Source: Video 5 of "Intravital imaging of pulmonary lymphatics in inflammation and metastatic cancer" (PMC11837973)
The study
The authors use a 3D-printed suction window to hold still the lung surface around a pulmonary vein in anaesthetised, ventilated mice, and film collecting lymphatics and the tissue around them.

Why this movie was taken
It belongs to a survey of cell types during acute lung inflammation, induced by bacterial LPS given into the airways. At least two recordings are shown in sequence, each one 2D field. "Alveolar macrophage reporter": Prox1-eGFP mouse (green, lymphatic endothelial reporter); red, PKH26 dye given into the airways days earlier to label alveolar macrophages; magenta, blood plasma (Evans blue); imaged 24 h after LPS. On-screen labels mark alveoli and a lymphatic vessel. "Platelet/megakaryocyte reporter": PF4-Cre:Rosa26-mTmG mouse; green, Pf4+ cells and platelets; red, membranes of other cells. Labels mark a lymphatic, interstitium and pulmonary venous blood. Scale bars 50 µm. The printed clock reads 0:00:00 in the first frame and 0:02:29 in the last; its units, and whether it restarts between recordings, are not stated.

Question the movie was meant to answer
Where are the labelled alveolar macrophages and Pf4+ cells or platelets after LPS, and do any travel in the lymphatics?

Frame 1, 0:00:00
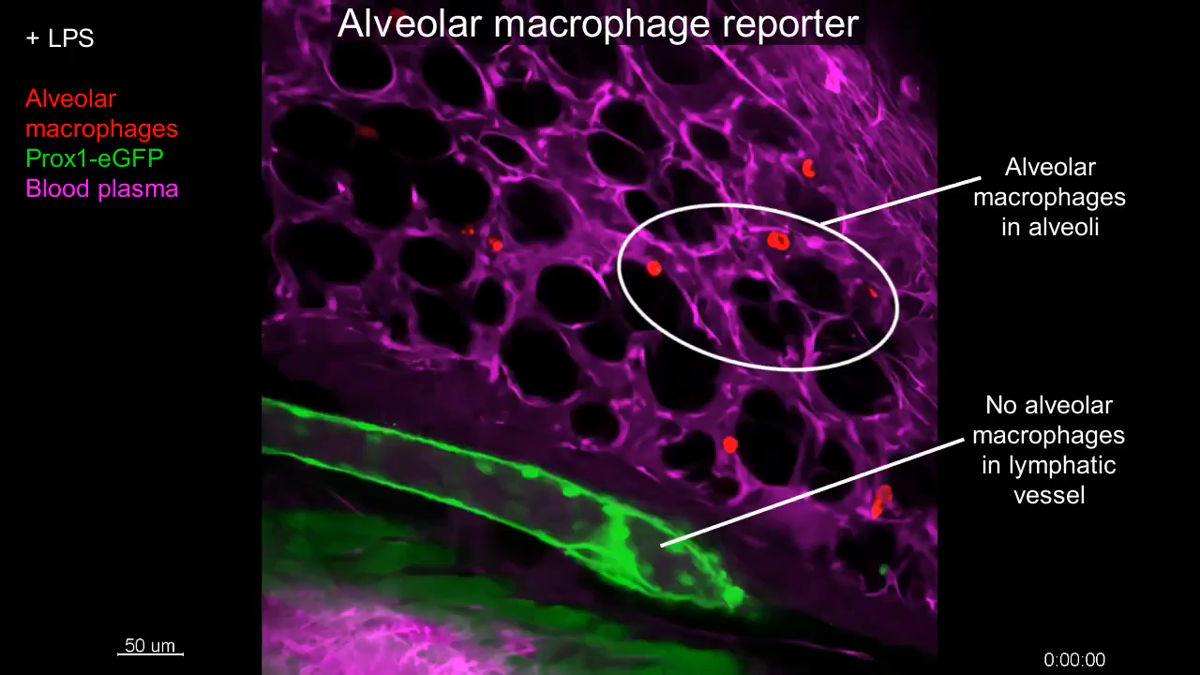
This is the lung surface beside a pulmonary vein, where air-filled alveoli, blood capillaries and a draining lymphatic lie within a few hundred micrometres of one another. Alveolar macrophages patrol the airspaces and clear particles and bacteria. Collecting lymphatics carry fluid and immune cells from the interstitium toward lymph nodes, with valves preventing backflow. The experiment asks whether LPS inflammation drives resident macrophages out of the airspaces and into this drainage route.

Twenty-four hours after LPS, the PKH26-labelled macrophages are sparse, compact cells about 10–15 µm across, lying in or against the alveoli; one shows a dark centre, probably its nucleus. None lies in the visible stretch of lymphatic lumen. Prox1-eGFP outlines the lymphatic endothelium and is brightest where folds cross the lumen, just as the vessel widens slightly from about 40 to 45 µm; this is probably a valve and its sinus, since valve endothelium expresses high Prox1 in other work. The fainter fibrous band along the vein may be its cardiac muscle sleeve, which in mice reaches into the lung (PMC3930634), because cardiomyocytes also express Prox1. Evans blue–labelled plasma fills the septa and vein, the airspaces stay black, and the lymphatic lumen is only faintly brighter than air, so gross alveolar flooding is not evident here. Unlabelled recruited leukocytes would go unseen, and one optical plane at one moment cannot exclude rare macrophage transit.

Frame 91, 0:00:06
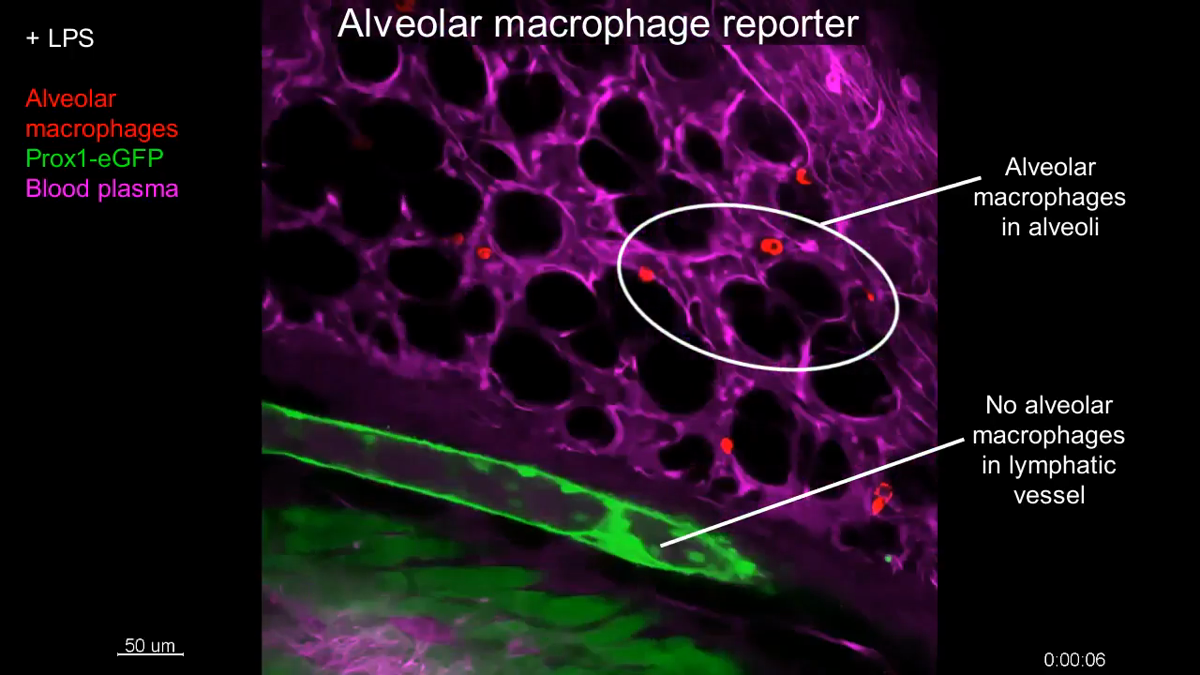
The alveolar macrophages stay at their posts. Each PKH26-labelled cell keeps the same alveolar neighbours, and none enters the visible lymphatic. The lung itself is moving: macrophages, septa and lymphatic shift back and forth, and cells near the pleura fade and return as the fibrous surface layer enters and leaves the optical plane. Ventilation probably drives this; in this study's companion recording of an uninflamed lung, stopping the ventilator stills both tissue and lymphatic valve. The clock reads in seconds, so six seconds is too short to reveal slow macrophage crawling, and staying put here does not show that they are sessile.

The lymphatic narrows again and again to about half its usual 35–40 µm and recovers by the next image. Sometimes the upstream segment is pinched while the valve region stays wide, and sometimes the reverse. Each image takes about 0.4 s, most of a breath, so different stretches are probably scanned at different moments of the same squeeze or shift. That explains the pattern better than a pumping wave. In other work, mouse lung collecting lymphatics have little smooth muscle and probably rely on breathing to propel lymph. The Prox1-eGFP band beside the vein now resolves into elongated, parallel blocks, strengthening its likely identity as cardiomyocytes. Evans blue still does not visibly fill the airspaces.

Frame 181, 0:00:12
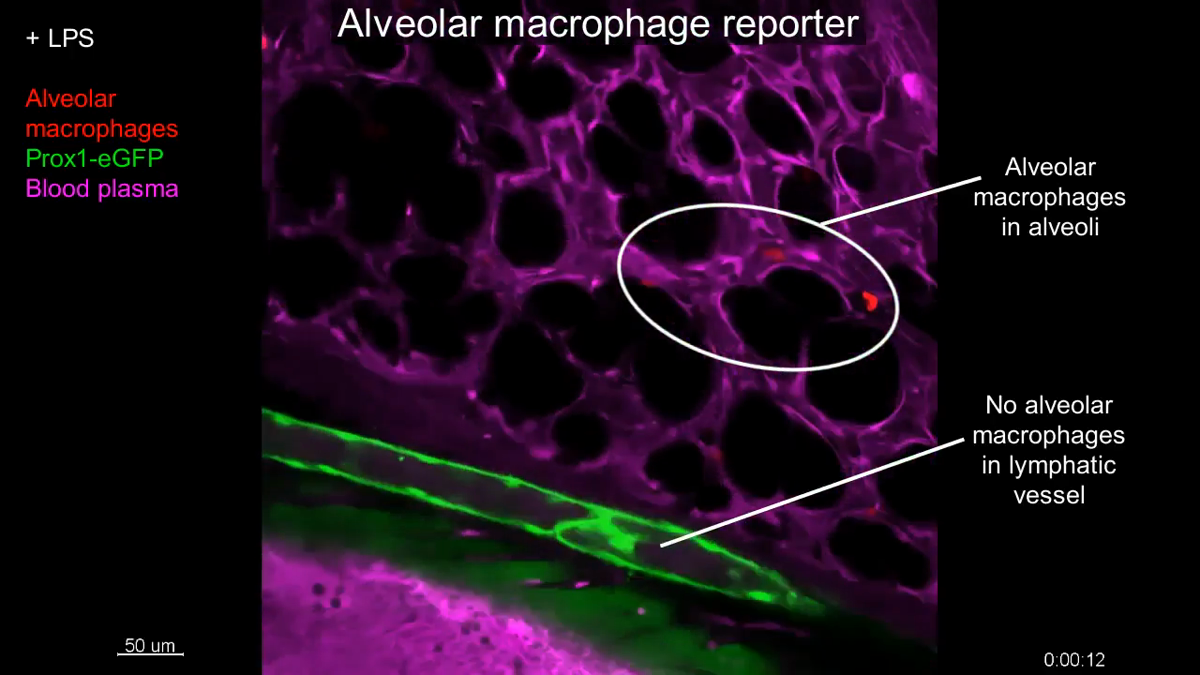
The imaged plane passes deeper through the vein and lymphatic, and the labelled alveolar macrophages still show no sign of leaving the airspaces. Most fade while the surrounding alveolar profiles change and one at an alveolar wall brightens, which fits cells leaving and entering focus rather than emigrating. No PKH26-labelled cell appears in the lymphatic.

Prox1-eGFP now resolves the suspected valve as thin leaflets that leave opposite walls and converge away from the long, straight segment. If that geometry is true in three dimensions, lymph would pass from this segment through the valve. The leaflets' outline varies, but shifting section prevents calling it opening or closing.

The probable cardiomyocyte sleeve now borders plasma-filled venous lumen, strengthening its identification. Dark round blood cells exclude Evans blue there; those sharp enough to resolve may be slow or adherent leukocytes. The lymphatic lumen and neighbouring interstitium remain slightly brighter than air, possibly from leaked dye-bound albumin, though scattered light could contribute.

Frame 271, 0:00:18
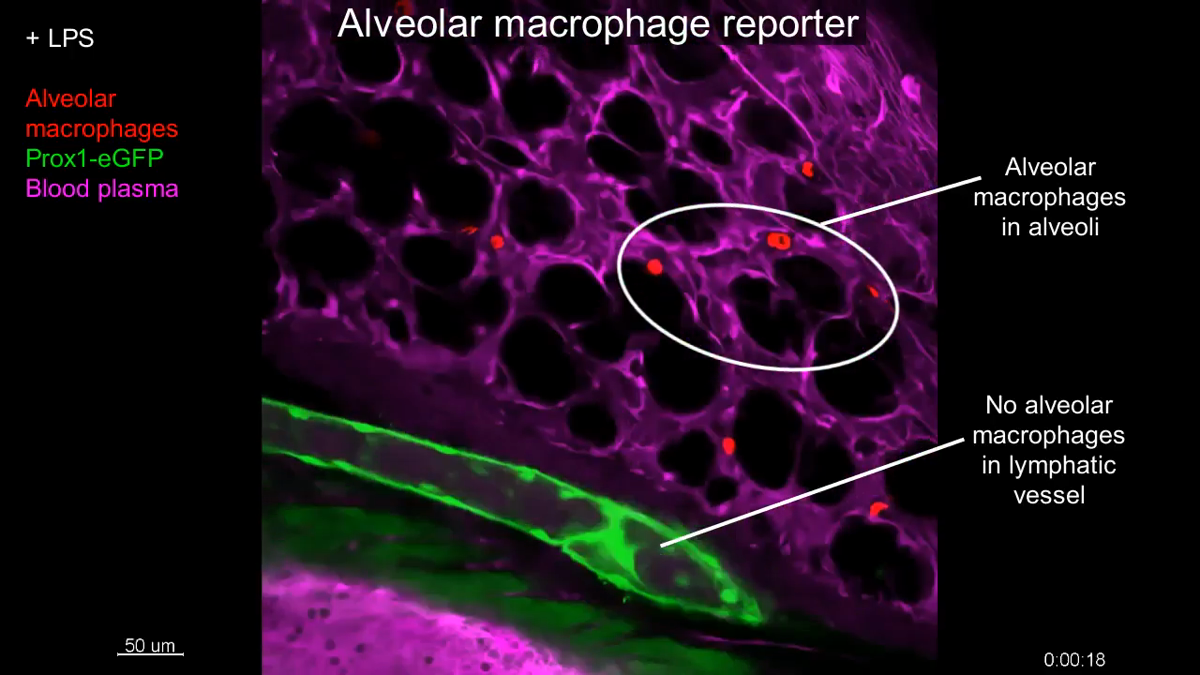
The alveolar macrophages never left. As the optical plane returns toward the pleura, with surface fibres reappearing, PKH26-labelled cells that had faded brighten again against the same alveoli, while the cell that was brightest at the deeper level dims. This reciprocal change supports focus rather than migration, and still no labelled cell occupies the lymphatic.

The lymphatic narrows to roughly half its width at least three times, at about 0:00:13, 0:00:15 and 0:00:17, and is wide again by the next image each time. The pinched part differs: first the upstream segment while the valve sinus stays open, then the upstream segment and valve, then the valve and beyond while the upstream segment stays wide. A squeeze or shift recurring with each breath, caught at different points of a slow scan, explains this better than a contraction passing along the vessel; one plane cannot separate squeezing from re-sectioning. If squeezing is real, the valve would help turn it into one-way flow. Its Prox1-eGFP leaflets now spread as a broad sheet, probably cut more face-on, so this does not establish closure. Faint spots within the lymphatic outline are probably endothelial nuclei in its roof or floor, not passing cells.

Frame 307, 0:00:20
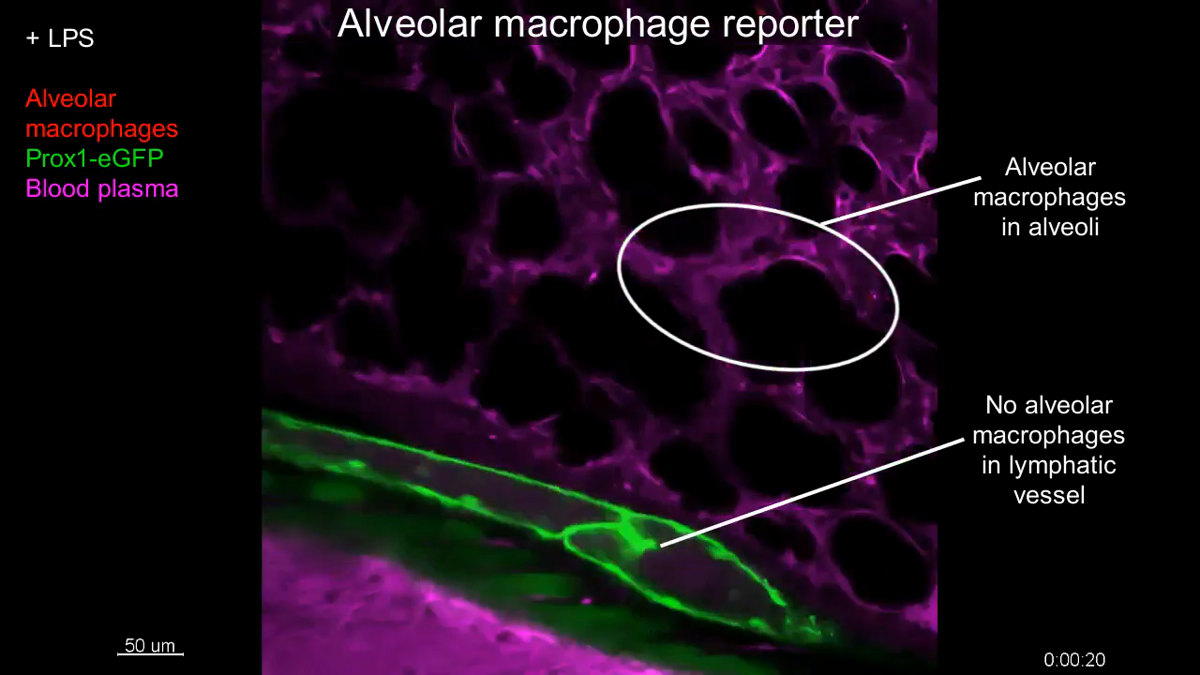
Breathing-scale motion again moves the lung through the optical plane, carrying the alveolar macrophages out of view together. They keep their alveolar neighbours until the plane shifts deeper, where all but a trace of PKH26 signal vanishes and the airspaces look larger and more confluent. Cells crawling away would not vanish in unison. No labelled cell appears in the lymphatic, although this deeper plane samples few macrophages anywhere. The larger airspaces could reflect depth, inflation or both.

The lymphatic narrows twice, recovering fully in between, each time as the surrounding alveolar profiles shift. This repeated coupling favours ventilation-driven squeezing or re-sectioning over intrinsic pumping.

The valve is now cut more nearly along its length: a Prox1-eGFP leaflet arches off the vein-facing wall, enclosing a pocket against that wall, and meets a shorter leaflet from the opposite side. A pocket on the far side from the straight segment supports the earlier inferred flow direction; the leaflets seem to touch, but one plane cannot establish closure.

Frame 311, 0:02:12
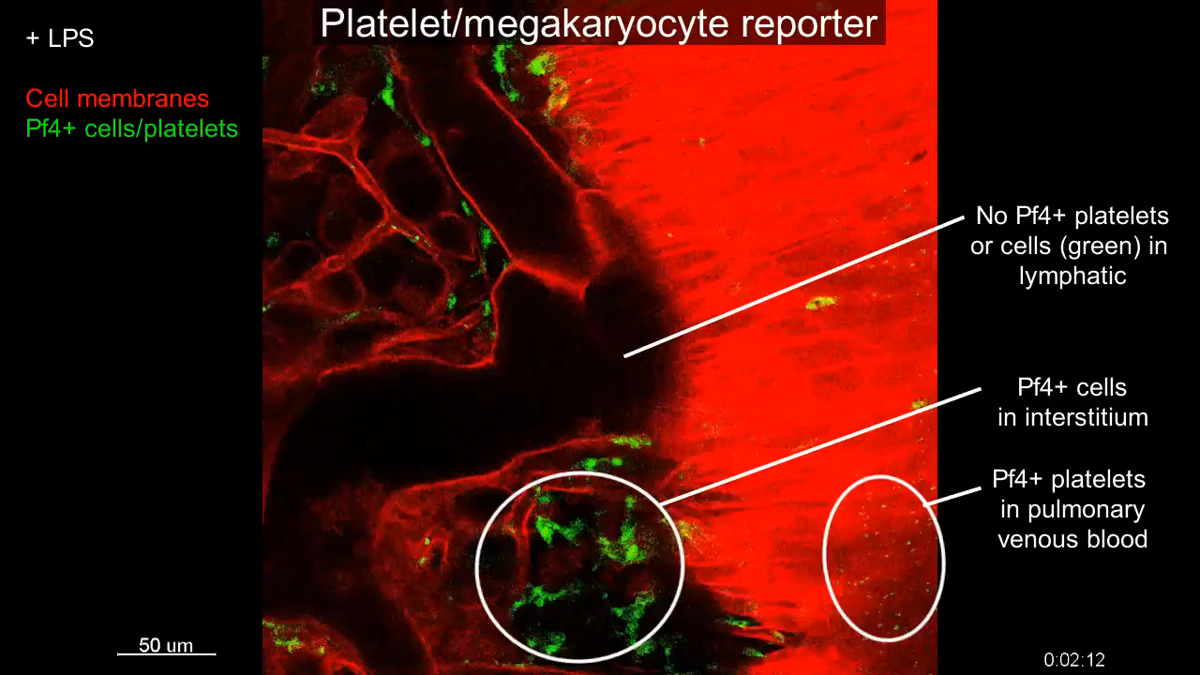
This is a different mouse, so nothing here follows from the macrophage recording. In PF4-Cre:mTmG tissue, Cre permanently switches a cell's membranes from tdTomato to GFP, and platelets inherit GFP from their megakaryocytes. Micrometre-sized GFP specks over the pulmonary vein fit circulating platelets, while much larger, irregular, branched Pf4+ cells occupy the interstitium and lie along the lymphatic's outer walls. Their identity is open. Bone marrow megakaryocytes are large and rounded, but lung megakaryocytes are mostly extravascular and of low ploidy (PMC11563682), so they need not be bulky; Pf4-Cre also recombines in cells of monocyte/macrophage origin (PMC8037568), so these could equally be interstitial macrophages.

The lymphatic bends sharply, outlined by thin membranes, and holds no Pf4+ cells or platelets in this plane. At this moment its lumen also shows no clear tdTomato-bearing cell, only a faint fleck in the narrower segment; because most leukocytes carry one reporter or the other, this extends the test beyond Pf4+ cells, although dim or out-of-plane cells could be missed. Parallel tdTomato-rich fibres with finger-like ends fit the vein's cardiomyocyte sleeve; an elongated Pf4+ cell overlying them may sit within the wall.

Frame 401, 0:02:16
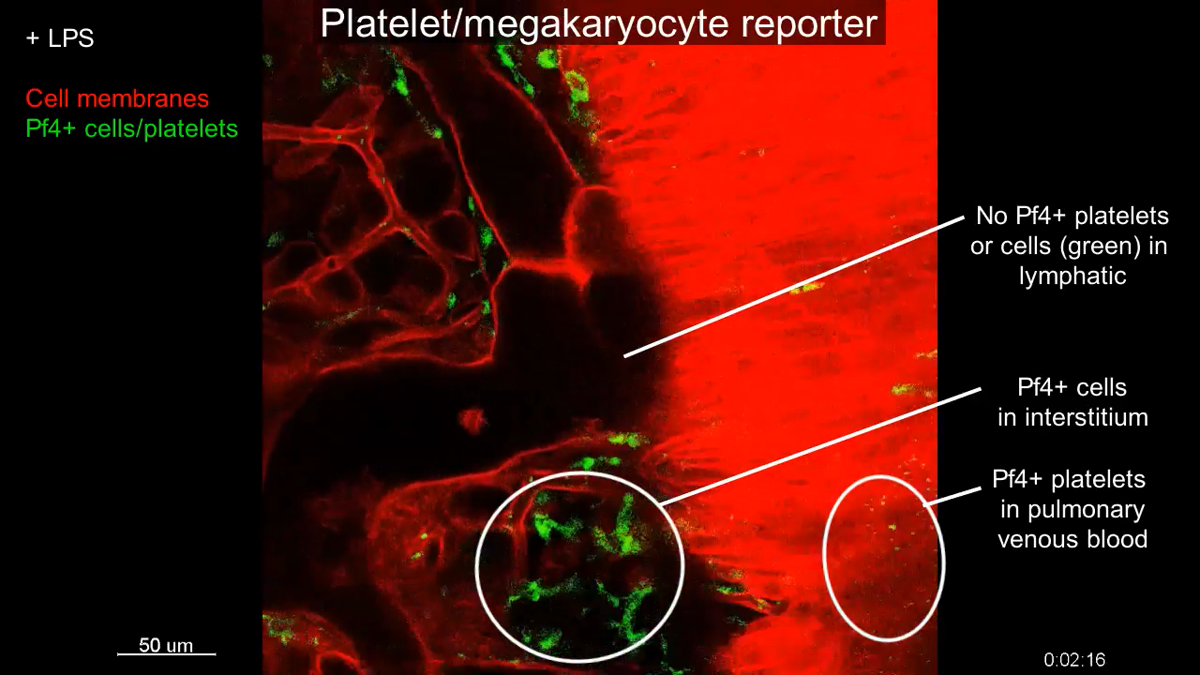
The lymphatic is carrying a cell: a single tdTomato-bearing, Pf4-negative cell about 12–15 µm across, probably a leukocyte leaving the inflamed lung, since red cells carry almost no reporter in this strain (PMC8037568). It appears at once in the narrower upstream segment, reaches the membrane folds that cross the lumen and hovers there for about 1.5 s, rocking back and forth. The folds are valve leaflets: in each cycle they swing between lying almost flat across the lumen, joined at a bright seam, and extending downstream as a funnel with its tips apart. The cell is above the flat leaflets, then lost from view, then beyond them within about 0.3 s, just as the funnel form appears, so it probably waited for an opening.

Beyond the valve it rocks back 15 µm or so before moving off, then covers about 60 µm in 0.8 s. That far exceeds leukocyte crawling, so lymph flow is carrying it, with small backward steps on the way.

The branched interstitial Pf4+ cells hold their places, as expected of tissue residents, while specks over the vein change from moment to moment, consistent with platelets in moving blood. No Pf4+ cell or platelet appears in the lymphatic, although its contents are clearly moving, which strengthens that negative result.

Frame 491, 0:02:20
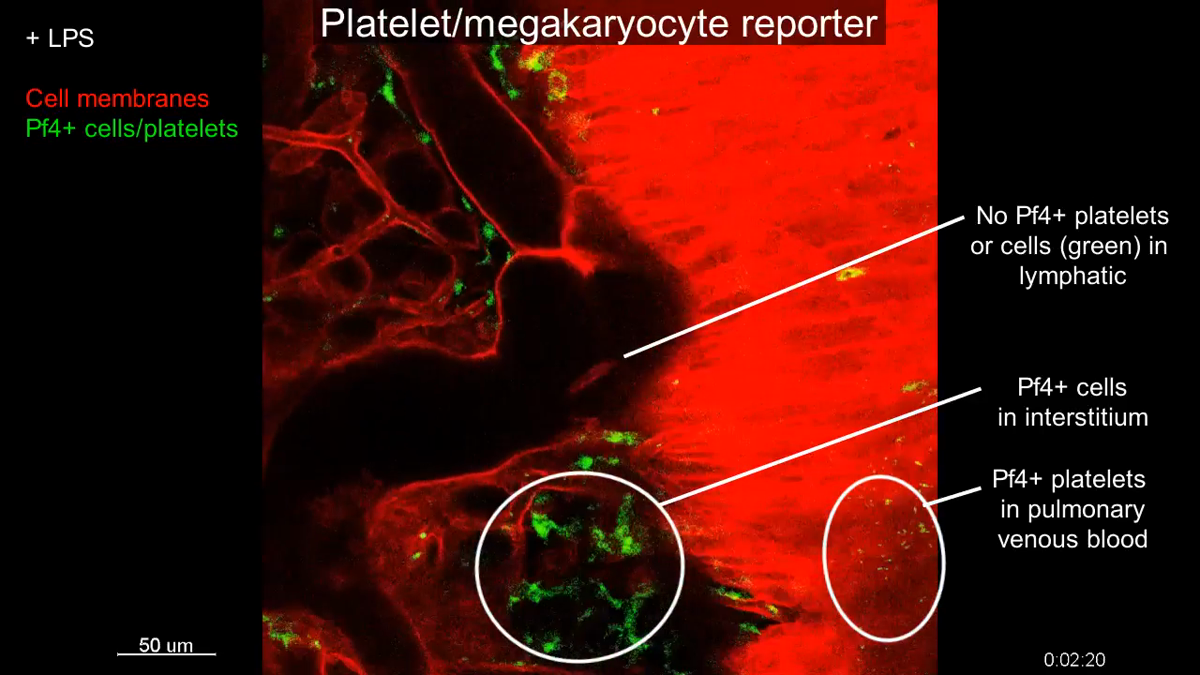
The lymphatic is draining more than an isolated leukocyte. A second probable leukocyte, also Pf4-negative, comes down the upstream segment and slips through the valve around 0:02:17–0:02:18. It lies above the leaflets when they form an open funnel, then beside the tips, then as a ring with a dim centre just beyond them, all within half a second. It then drops out of the plane, and about 50 µm further on, near the far wall, a probable leukocyte appears that is most likely the same cell.

Transport is uneven. The first cell makes almost no headway for more than a second, rocking by up to about 30 µm, then drifts on at roughly 50–80 µm/s and leaves view by 0:02:20. The second stalls in turn below the valve. The alveolar side of the vessel moves only a few micrometres, but the vein wall swings far more, so lymph is probably sloshing between surges. Late in the interval the second cell's round profile begins to alternate with a longer, brighter one in successive images, either one cell turning and shifting or two cells at different depths.

The valve leaflets part and meet repeatedly, on the rhythm of the moving lung. Platelet specks briefly become abundant over the vein, probably as the plane samples more blood, yet no Pf4+ signal enters the lymphatic, while interstitial Pf4+ cells stay put.

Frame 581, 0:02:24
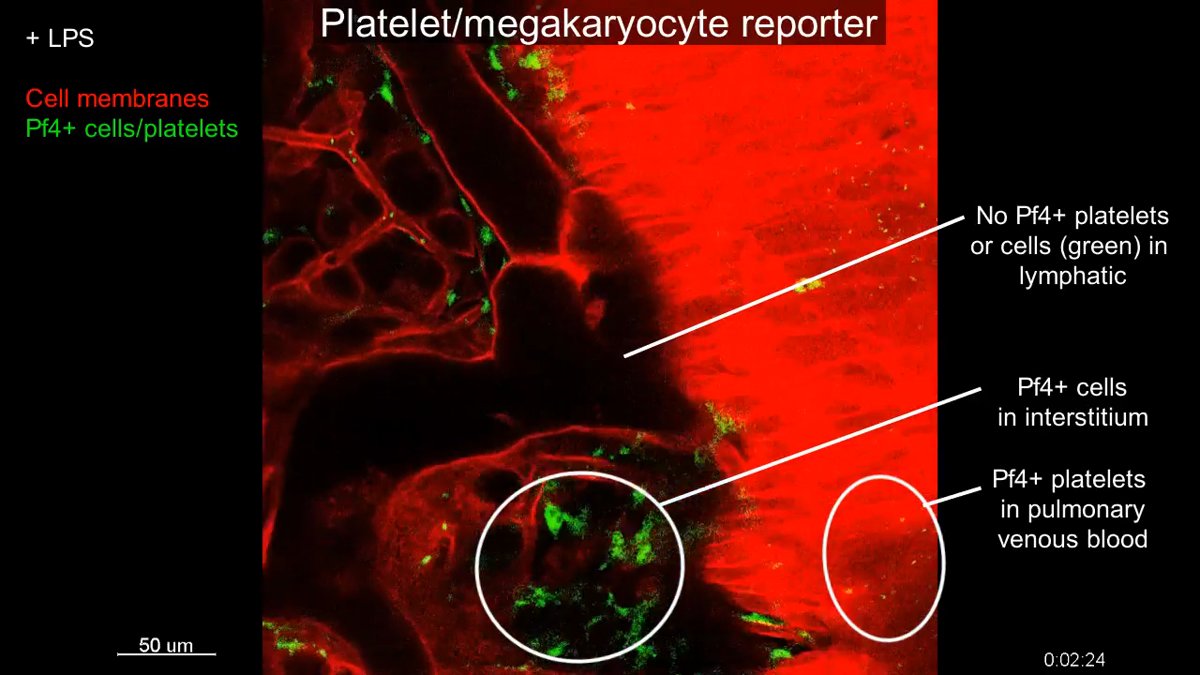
The inflamed lung is draining a succession of cells. Another tdTomato-bearing, Pf4-negative cell comes down the narrow upstream segment about 0:02:21, reaches the valve, backs off by some 25 µm and hovers above the leaflets through several of their swings. About 0:02:24 it is above the flat, joined leaflets; they then extend into an open funnel and the cell is lost from view; within half a second it sits just beyond them. The brief invisible step is the crossing itself, so at least three probable leukocytes have now passed.

In the wide channel, two profiles alternate from image to image as the lung rocks: a small round one that drifts downstream by about 70 µm, and a longer, brighter one that mostly stays below the valve until late, then follows. They are more likely two cells at different depths, seen in turn, than one cell sloshing some 50 µm each way, because the newly arrived cell nearby hardly shifts between the same images. That would make four cells.

A ragged Pf4+ patch comes into view where the lymphatic's outer wall meets the vein. It stays in that corner as the tissue shifts, so it is probably a perivascular interstitial cell brought into focus. No Pf4+ cell or platelet joins the traffic, further strengthening the negative result.

